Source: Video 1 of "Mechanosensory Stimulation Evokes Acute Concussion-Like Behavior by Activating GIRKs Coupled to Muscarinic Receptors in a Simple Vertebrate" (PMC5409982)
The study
The authors study how newly hatched Xenopus laevis tadpoles (two days old, stage 37/38) respond to mechanical stimulation of the head. They combine behavioural filming with recordings of motor nerves and single neurons in immobilised animals.

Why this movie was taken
It is part of the basic description of natural behaviour, before any restrained or electrically stimulated preparation. A tadpole swims freely in a Petri dish (5 cm across according to the methods) with grid paper underneath. Swimming is started by dropping the animal into the dish from a plastic transfer pipette. There is no drug, label or fluorescent marker; this is ordinary colour video in a single view. Grid lines are 5 mm apart according to the caption (the methods mention 1-mm grid paper). Filming was with a GoPro camera at 120 or 240 frames per second; which rate applies here, and the playback speed of this file, are not stated. No clock is printed.

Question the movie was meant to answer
How does a freely swimming tadpole move in relation to the solid dish wall, and what happens to its swimming around any contact with it?

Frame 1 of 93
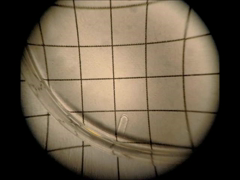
The system is a two-day-old Xenopus hatchling, about 5 mm long, whose swimming circuit is simple and well mapped. From other work, touch-sensitive Rohon-Beard neurons innervate the trunk skin and trigeminal neurons the head skin. Their input can recruit excitatory descending interneurons in the hindbrain and rostral spinal cord, which sustain each other's firing. Commissural inhibitory neurons make the two sides alternate, so motoneurons contract the segmented trunk muscles left, then right, at roughly 10 to 25 Hz, and each bend travels from head to tail. Once started, swimming outlasts its trigger. It can be stopped by pressure on the head or cement gland, through trigeminal neurons that excite GABAergic reticulospinal neurons in the hindbrain [PMC8699619].

The experiment asks whether an ordinary wall, met by the animal's own movement, engages such head pathways, and whether swimming then stops, turns or continues.

At this moment the circuit's state cannot be read, because no tadpole is identifiable in the open water. The clear, blunt, parallel-sided object beside the wall lacks a yolky belly, eyes or tapering tail, so it is not an animal and is probably an inert part of the setup. Release from the pipette would give the skin and balance organs a strong stimulus, but neither release nor swimming is visible yet.

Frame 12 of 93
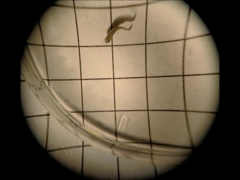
The swimming circuit is now running: the tadpole has entered head first from out of view and drives itself across open water toward the wall, covering roughly one body length (about 5 mm) in the last few frames. Its trunk and tail curve in opposite directions, forming an S. This fits a contraction wave travelling tailward, with rostral muscle segments on one side active while more caudal segments still follow the previous, opposite-side contraction. From other work, this head-to-tail delay comes from the timing of motoneuron firing along the cord, and it pushes water backward to give thrust.

The shadow is separated from the body, so the animal swims above the floor without visible solid contact. Swimming is thus probably self-sustained after a trigger that was not filmed, although momentum from release may contribute.

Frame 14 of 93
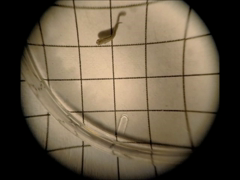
The trunk has switched to the opposite swimming bend, the first direct sign in this movie of the circuit alternating between sides. The trunk now curves sharply toward the flank that was on the outside of the previous bend. Only the tail tip still curves the old way, as expected if the earlier bend has travelled tailward and a new one has formed behind the head. The simplest reading is half a swimming cycle: motoneurons on one side fall silent under commissural inhibition while the other side fires. The file repeats an image here, so more cycles could have passed and the rate cannot be measured.

The head has moved about 1.4 mm and swung tens of degrees toward the newly bent side. This is probably mostly the side-to-side yaw that accompanies each stroke rather than a turn, but later strokes must show whether the heading holds. The wall is still about two body lengths away, so contact did not cause this bend.

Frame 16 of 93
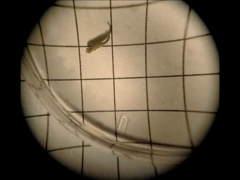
The tadpole keeps driving toward the wall, and its bend now sits in the tail instead of the trunk. The trunk has nearly straightened and the tail curls toward the side the trunk was bent to, replacing the opposite curl at its tip. At this phase, rostral motoneurons on that side have probably stopped firing while more caudal muscle segments are contracting or just finishing, and the opposite side is about to fire rostrally.

The head has advanced nearly 2 mm. In other work a 5-mm hatchling covers about 2 mm per swimming cycle (about 20 mm/s, modelled at 100 ms per cycle) [PMC8699619], so this jump probably hides about one whole cycle, and the bend now in the tail need not be the one seen in the trunk before. The wave's travel is therefore better supported by forward progress, which needs a tailward wave, than by matching the two postures.

The head has swung back slightly toward its line of travel, which supports reading the earlier swing mostly as stroke yaw, not a turn. The wall is still about one and a half body lengths ahead and the shadow remains separate from the body, so the circuit is still cycling without visible solid contact.

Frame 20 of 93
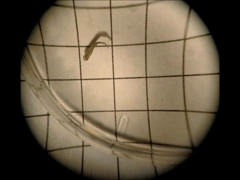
The opposite flank now appears to have taken its turn. The trunk-tail junction and tail form a deep bend toward the other side, the reversal expected after the previous wave ran tailward. Motoneurons there probably fired as the first side fell under commissural inhibition, and the contraction has already passed the anterior trunk, which is nearly straight. A roll about the long axis could exaggerate or mimic the side switch, and repeated images mean cycles may be missing, so the rate remains unknown.

The head has advanced about 1 mm and swung roughly 30° toward the newly bent side, opposite to the swing seen with the earlier stroke. This strengthens the reading of stroke yaw, although a turn could add to it. The wall is still well over a body length away and the shadow is offset from the body, most clearly along the tail, so this bend is driven without visible solid contact.

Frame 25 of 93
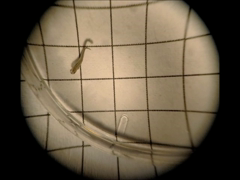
The circuit goes on cycling as the tadpole closes on the wall, and it is caught in the phase where one stroke leaves the tail as the next begins. A bend toward the side of the deep curve seen before is now confined to the tail near its tip, while the anterior trunk curves gently the opposite way, giving a shallow S. Motoneurons on the tail-bend side have probably stopped firing rostrally and freed the opposite side from commissural inhibition, so the first muscle segments there are starting to shorten.

The head has advanced nearly 3 mm, more than the roughly 2 mm a hatchling covers per cycle in other work [PMC8699619]. At least one whole cycle has therefore probably gone unseen, and the tail bend may belong to a later stroke than the deep bend seen before. The opposite curves along one body still favour a travelling bend, but neither rate nor stroke number can be read.

The head swung toward the newly bent flank, then slightly back, again as stroke yaw would predict. The animal is closing on the wall almost head on and is now under one body length away, with no sign of slowing or avoidance. The shadow lies closer to the body, so the tadpole may be sinking, though changing posture could contribute.

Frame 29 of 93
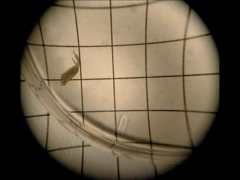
The tadpole is still swimming strongly, now bent toward the flank that was only lightly curved at frame 25. A sharp bend occupies the trunk-tail junction, the old opposite curl at the tail tip has gone and the whole tail sweeps toward that flank. Motoneurons there have probably fired in head-to-tail order, with commissural inhibition holding the other side silent. This may be the stroke that was starting at frame 25 or a later one, since the distance covered since then is about that of a whole cycle in other work.

The head has advanced a little over 2 mm and swung roughly 10° toward the bent flank, again as expected from stroke yaw. Most of that advance came in the later part of the interval, so there is no braking before the wall, now roughly 2 mm ahead. Skin touch neurons cannot yet be reporting solid contact, though water pushed ahead of the snout might stimulate them weakly.

The tail still stands off from its shadow by about the same distance, so this interval does not support my suggestion that the animal is sinking.

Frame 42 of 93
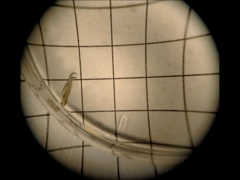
The swimming circuit keeps running as the head reaches the wall, so this encounter has not triggered an immediate stop. The tail has swung to one side, back and across again, at least two further reversals, so motoneurons on the two sides are probably still alternating, although a tail can also carry on briefly by inertia. The snout comes to within a fraction of a millimetre of the wall and probably touches it, although the wall's refraction hides the exact moment.

As it arrives, the animal also appears to roll partly onto one side. Both eyes sat evenly at the snout during the approach; now one eye dominates and the flank shows a dark patch behind it. Hatchlings normally swim belly down with the heavy belly as ballast [PMC8699619], so the wall has probably tipped the body, or its keel-like balance is failing as it slows.

The head's path bends from toward the wall to along it, and the trunk turns roughly 25° toward the wall's direction. Headway slows but does not cease. The simplest explanation is passive: continued tail thrust makes the head slide along the curved surface. A sensory-driven turn could add to it. Trigeminal endings may be firing, but if so, their drive to the inhibitory reticulospinal neurons has been too weak or brief to silence the rhythm so far.

The tail now lies closer to its shadow, so the sinking suggested earlier becomes plausible again, though the roll or body pitch could contribute.

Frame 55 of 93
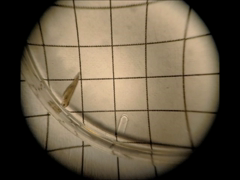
Swimming has stopped: the circuit's alternating output has evidently fallen silent while the snout rests at the wall. The last tail curl unwinds within the first few frames, probably passively, then the trunk and tail stay straight through the rest of the interval, with the head having slid only about 0.3 mm. A wall can block headway but leaves the tail free to beat, so the loss of tail movement points to motoneurons ceasing to fire on both sides.

The stop follows probable head contact within about two tail reversals seen on film, which fits trigeminal endings, pressed by the animal's own thrust, exciting the GABAergic reticulospinal neurons that inhibit the swimming circuit. That drive, which I judged too weak or brief at frame 42, may simply have needed longer. Swimming bouts also end spontaneously, so one encounter cannot prove cause.

The roll that began at contact persists: the tail, a thin line seen edge-on in open water, now shows as a blade about twice as wide. The animal therefore probably rests on its side, as hatchlings do on a tank floor [PMC8699619], and the tail nearly overlapping its shadow fits settling close to the bottom. Mucus from the cement gland could help hold it, but no attachment is visible.

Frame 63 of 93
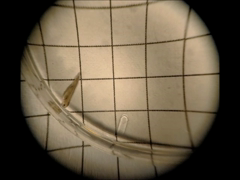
The swimming circuit stays silent: the tadpole does not visibly move, its snout remaining at the wall and its trunk and tail straight throughout. With no renewed bend on either side, this looks like a true end to the bout rather than a gap between strokes, although the playback rate is unknown, so the length of the rest cannot be given.

From other work, swimming persists because excitatory interneurons keep re-exciting one another, so inhibition need only break that loop. The circuit can then stay quiet without continued inhibition until a new stimulus arrives. That could explain the lasting rest here, but ongoing pressure on the head or a spontaneous end to the bout would look the same.

The animal also neither drifts nor rebounds from the wall. Support from the floor and wall could hold it passively, and cement gland mucus may help, but stillness alone cannot show attachment.

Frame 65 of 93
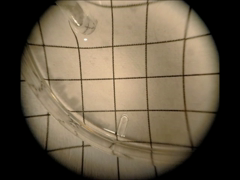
The resting tadpole has not swum away: its trunk and tail stay straight up to the last frame before the scene changes all at once, including the lighting and water surface, which indicates a cut to a new trial. The first bout therefore ends, as far as the film shows, with the swimming circuit silent and the snout at the wall. Any later restart went unfilmed, and the cut fixes no duration for that rest.

A transfer pipette now dips into the water well away from the wall, and no tadpole can be made out in the dish or the tip. The circuit's state is thus unknown again. Ejection would probably excite touch endings in the trunk and head skin through water flow and contact, enough to start a bout. Whether this is the same animal cannot be told.

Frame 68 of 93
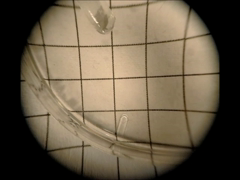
The swimming circuit's state is still unknown, because no tadpole can be made out in the open water or at the wall. The image holds still for most of this interval. Then the pipette tip appears abruptly in a new place, and the water surface, which had been drawn up around it and was bending the grid lines, is nearly flat. The tip has therefore probably been lifted clear of the water or almost so, though a short skip or another cut would look the same.

A greyish patch lies inside the tip. It could be a trapped water column or part of an animal waiting to be dropped, but no eyes, yolky belly or tail can be distinguished. If the tadpole is still inside, the strong stimulus of the drop, to touch endings in the trunk and head skin and perhaps to the balance organs, is still to come. If it has already been released, it has left the view, and the start of its swimming was not filmed.

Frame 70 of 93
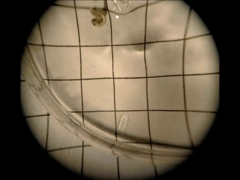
The tadpole is now in the water beside the pipette tip, and its muscles are probably contracting strongly along one side. Its head, marked by the dark eyes, is tucked back in a tight curl of the trunk, much deeper than any bend in the first bout. The surface is freshly dimpled and bends the grid lines, which fits a release just before this image. That supports my frame 68 alternative that the animal had yet to be dropped, though the moment itself falls between images.

In other work, touching the skin excites Rohon-Beard or trigeminal neurons and often evokes a flexion before swimming, while sustained pressure can evoke struggling, with slower, stronger bends that travel from tail to head. Either could produce this coil, or ejection flow could have folded the body passively. A single posture shows no rhythm, so swimming is not yet established. The wall is about two body lengths away and played no part in this bend.

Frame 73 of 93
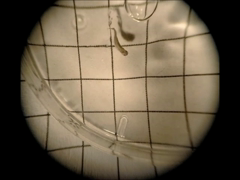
The tadpole has uncoiled and is probably starting to swim. Its trunk is nearly straight, curving gently toward the flank that was on the outside of the coil, while the tail tip still hooks the original way. This shallow S fits motoneurons on the coiled side falling silent rostrally under commissural inhibition as the opposite side begins to fire, with the older bend passing off the tail. A body roll could mimic the reversal. The image repeats before jumping to this posture, so unseen strokes are possible and no rate can be read.

The head now lies roughly 6 mm from its earlier position and points away from the pipette. Thrust is likely, though the ejection jet could have carried the animal. The clearly offset shadow places it well above the floor, with the wall more than two body lengths away. The release of the tight coil favours a brief flexion, or passive folding, over prolonged struggling, but only further alternating bends would establish swimming.

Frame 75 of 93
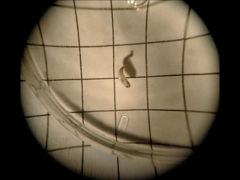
The second bout now looks like swimming rather than release from a passive fold. The shallow trunk curve of frame 73 has given way to a deep bend at the trunk-tail junction toward the same flank, the tail sweeps that way, and the old opposite hook no longer shows at its tip. Motoneurons on this flank have probably fired while commissural inhibition kept the other side quiet. The head has advanced about 5 mm, a full body length, toward the wall in one jump between repeated images. In other work a hatchling covers about 2 mm per cycle [PMC8699619], so two or more whole cycles were probably missed and this bend need not be the one that was starting at frame 73. Such steady forward progress, rather than the order of the bends, is what argues against struggling, in which bends spread from the rear of the body toward the head.

The head points slightly toward the bent flank relative to its path, as stroke yaw predicts. The pipette has largely withdrawn and the surface has flattened, so the ejection jet is a weaker explanation for this advance, though it may still contribute. The wall is still about one and a half body lengths away and the shadow is offset, so no solid contact drives the rhythm.

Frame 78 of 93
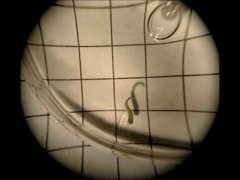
The second bout continues, and the tadpole now drives itself to about 3 mm from the wall. The bend that was at the trunk-tail junction now sits in the tail, while the anterior trunk curves slightly the opposite way. This shallow S fits the phase in which rostral motoneurons on the earlier flank have fallen silent and the other side is beginning to fire, though body roll could alter the apparent curve.

The head advanced about 5.5 mm in one jump between repeated images, far more than such a small posture change should yield. Whole cycles were therefore probably missed again, and the similar bend is likely to come from a later stroke.

The head has swung back from the bent flank, as stroke yaw predicts. The shadow offset is similar, so the animal is still above the floor. It passes close to the clear object, but contact is not evident, nor is any stop; trigeminal endings cannot yet be reporting the wall.

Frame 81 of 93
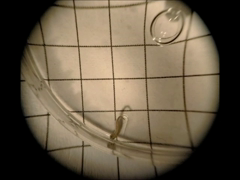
The tadpole's head has reached the wall, and its body is still bent as if swimming, so no stop is visible at this second encounter. The snout lies at the wall's inner face, where contact is probable but refraction hides the exact moment. The trunk axis has swung by roughly 30°, the head is angled further that way, and the tail still hooks toward the opposite side. Motoneurons may be driving this S, or the wall may be deflecting the head while tail thrust continues.

The head advanced about 3.5 mm in one jump after repeated images. With the tail bend on the same side as before, whole cycles were probably missed.

Trigeminal endings may now be firing, but one posture cannot show whether inhibition is silencing the rhythm. The body also overlaps the clear object, so touch there could add to the stimulus. The closer shadow does not prove sinking, because the lighting changed too.

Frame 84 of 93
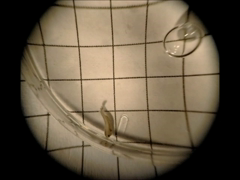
The second bout has not visibly ended, but the tadpole has now rolled partly onto its side at the wall. The image repeats, then jumps to a body swung about 30° around the snout, with the tail carried across to the other side. The even pair of eyes seen before contact has given way to one dominant eye with a dark patch behind it, and the body looks broader, the same change as at the first encounter. The wall has probably tipped an animal that in other work swims belly down with the belly as ballast [PMC8699619].

The trunk now bends away from the earlier tail hook, and the tail tip curls the other way. This S fits at least one more alternation, with motoneurons on the newly bent flank firing while a previous bend leaves the tail. The roll weakens that reading, however, because side-to-side bends then point partly toward or away from the viewer, and water drag or rebound could also swing the body passively. At rest after the first bout the body lay straight, so this curvature still favours muscles contracting.

The head has shifted only about 0.5 mm, so the wall probably blocks headway while any thrust presses the snout against it. Trigeminal endings may be firing, but as at the first encounter, any inhibition has not clearly abolished the bending. The body has also swung clear of the transparent object, which stayed put, so it is not holding the animal.

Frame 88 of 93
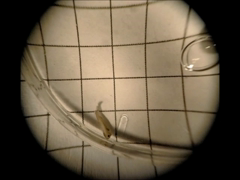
The second bout may be winding down, but the tadpole has not clearly stopped. After repeated images, its trunk has lost most of the bend seen at frame 84 and is nearly straight, while the tail tip still curls the same way. Motoneurons on the flank that was bending have probably fallen silent along the trunk, and no new bend has visibly formed on the opposite side. That is what a last wave would leave if trigeminal drive to GABAergic reticulospinal neurons were silencing the circuit, yet a brief mid-stroke phase, or water drag on a passive tail, could look the same. At the first stop the tail straightened completely, so the remaining curl counsels caution.

The snout has shifted only about 0.3 mm at the wall, while the body has pivoted roughly 10° further around it, bringing the trunk closer to the wall's direction. Thrust against a blocked head, or coasting after the last stroke, would explain this without an active turn.

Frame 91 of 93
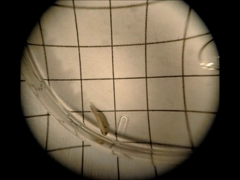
The tadpole has lost its tail-tip curl and slipped backward at the wall, so it is no longer thrusting against it. After repeated images, its eye has moved about 0.6 mm along the wall, mostly tail first along its own axis. Forward swimming would push the other way, so elastic rebound, drift or flow from the withdrawing pipette is more likely. It also means that no cement gland attachment is holding the head firmly, unlike the motionless snout after the first bout.

The trunk and tail now form a gentle C toward the opposite flank, the wall side. One more weak stroke, with motoneurons firing on that flank, could produce this. However, the animal lies partly on its side with the tail showing as a broad blade, so some of the curve may be its back-to-belly shape, or a tail recoiling passively after the last stroke. The curve is much shallower than the open-water bends, which fits a fading or already silent rhythm.

The trigeminal pathway may be weakening the circuit, but no held straight posture confirms a stop.

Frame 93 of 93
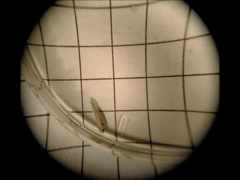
The second bout is probably ending, but the film stops before a held, straight posture could confirm that the circuit is silent. After a repeated image, the tadpole's gentle C toward the wall-side flank has become shallower, and no bend has appeared on the other side. Motoneurons may have fallen quiet, leaving the trunk to relax, although whole weak strokes could be missing.

The head has shifted about 0.5 mm along the wall and the tail has moved back with it. Forward thrust would not explain this backward component, so passive rebound or drift is more likely, perhaps aided by flow from the withdrawing pipette. The animal has neither turned and swum off nor visibly attached.

Across both trials, swimming outlasts first contact and then wanes at the wall, convincingly stopping only in the first. That fits trigeminal drive to GABAergic reticulospinal neurons, but two encounters cannot exclude spontaneous endings.

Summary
A hatchling tadpole swims when hindbrain and spinal excitatory interneurons sustain each other's firing while commissural inhibition makes the two sides alternate. In other work, pressure on the head excites trigeminal neurons, which recruit GABAergic reticulospinal neurons that stop swimming [PMC8699619]. No clock is printed, so times are frame numbers.

In the first trial, a tadpole enters already swimming (frame 12). Its bends change sides as it approaches the wall almost head on (frames 14 to 29), but whole strokes are missed between images: the same bend recurs only after 4 to 7 mm, against about 2 mm per cycle in other work. It reaches the wall by frame 42, makes further tail reversals and rolls partly onto its side as its head deflects along the surface, then straightens by frame 55 and stays still until the cut at frame 65.

In the second, sampled more sparsely still, a tadpole appears tightly coiled beside the pipette (frame 70), uncoils and swims (frames 73 to 78). Its snout reaches the wall by frame 81. It rolls and its bend appears to reverse (frame 84), then it shows only shallow curvature and slips backward along the wall by about 1.2 mm in all (frames 88 to 93). The neurons themselves are inferred, not seen.

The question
Partly answered. In both trials the tadpole swims toward the wall without visibly slowing or turning away beforehand (frames 25 to 29 and 75 to 78). Probable head contact does not stop it at once: bending continues at the wall (frames 37 to 42, less surely 84). Swimming then clearly stops in the first trial, with the snout at the wall and the body straight (frames 55 to 63). In the second it appears to wane, but the film ends first. Neither animal is seen swimming off again. Two encounters, with contact partly hidden by refraction, cannot separate a contact-induced stop from a spontaneous one, or show the pathway. In the companion film of a pinned tadpole, a rod tapping the head is followed almost at once by the end of tail beating, which makes a contact-induced stop here more plausible.

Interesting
1. Bending outlasts probable contact (frames 37 to 45 and 81 to 84). Inhibition may need sustained or repeated pressure to break the rhythm, or the tail may carry on by inertia, as in a model tadpole meeting a wall [PMC8699619]. The delay is fairly sure in the first trial, its cause a guess. Test with a force-sensing wall, high-speed video and motor nerve recording, then cut the trigeminal nerves or block GABA-A receptors.

2. A tight coil precedes swimming at release (frame 70). It could be a touch-evoked flexion, brief struggling or passive folding by the jet. Gripped tadpoles also coil before and after struggling [PMC12723385]. The coil is clear, its origin uncertain. Test by ejecting immobilised tadpoles for passive folding, and record motor nerves during controlled skin touch.

3. Both tadpoles roll partly onto their side at the wall (frames 37 and 84), before any clear stop. Evenly paired eyes give way to one dominant eye, and the tail changes from a thin line of 0.3 to 0.45 mm to a blade about twice as wide. The wall may tip the body, or the belly-down posture may need steady swimming, since resting hatchlings lie on one side. Moderately sure; if so, the late shallow C may be partly back-to-belly shape rather than another stroke. Test with simultaneous top and side views, comparing spontaneous stops in open water.

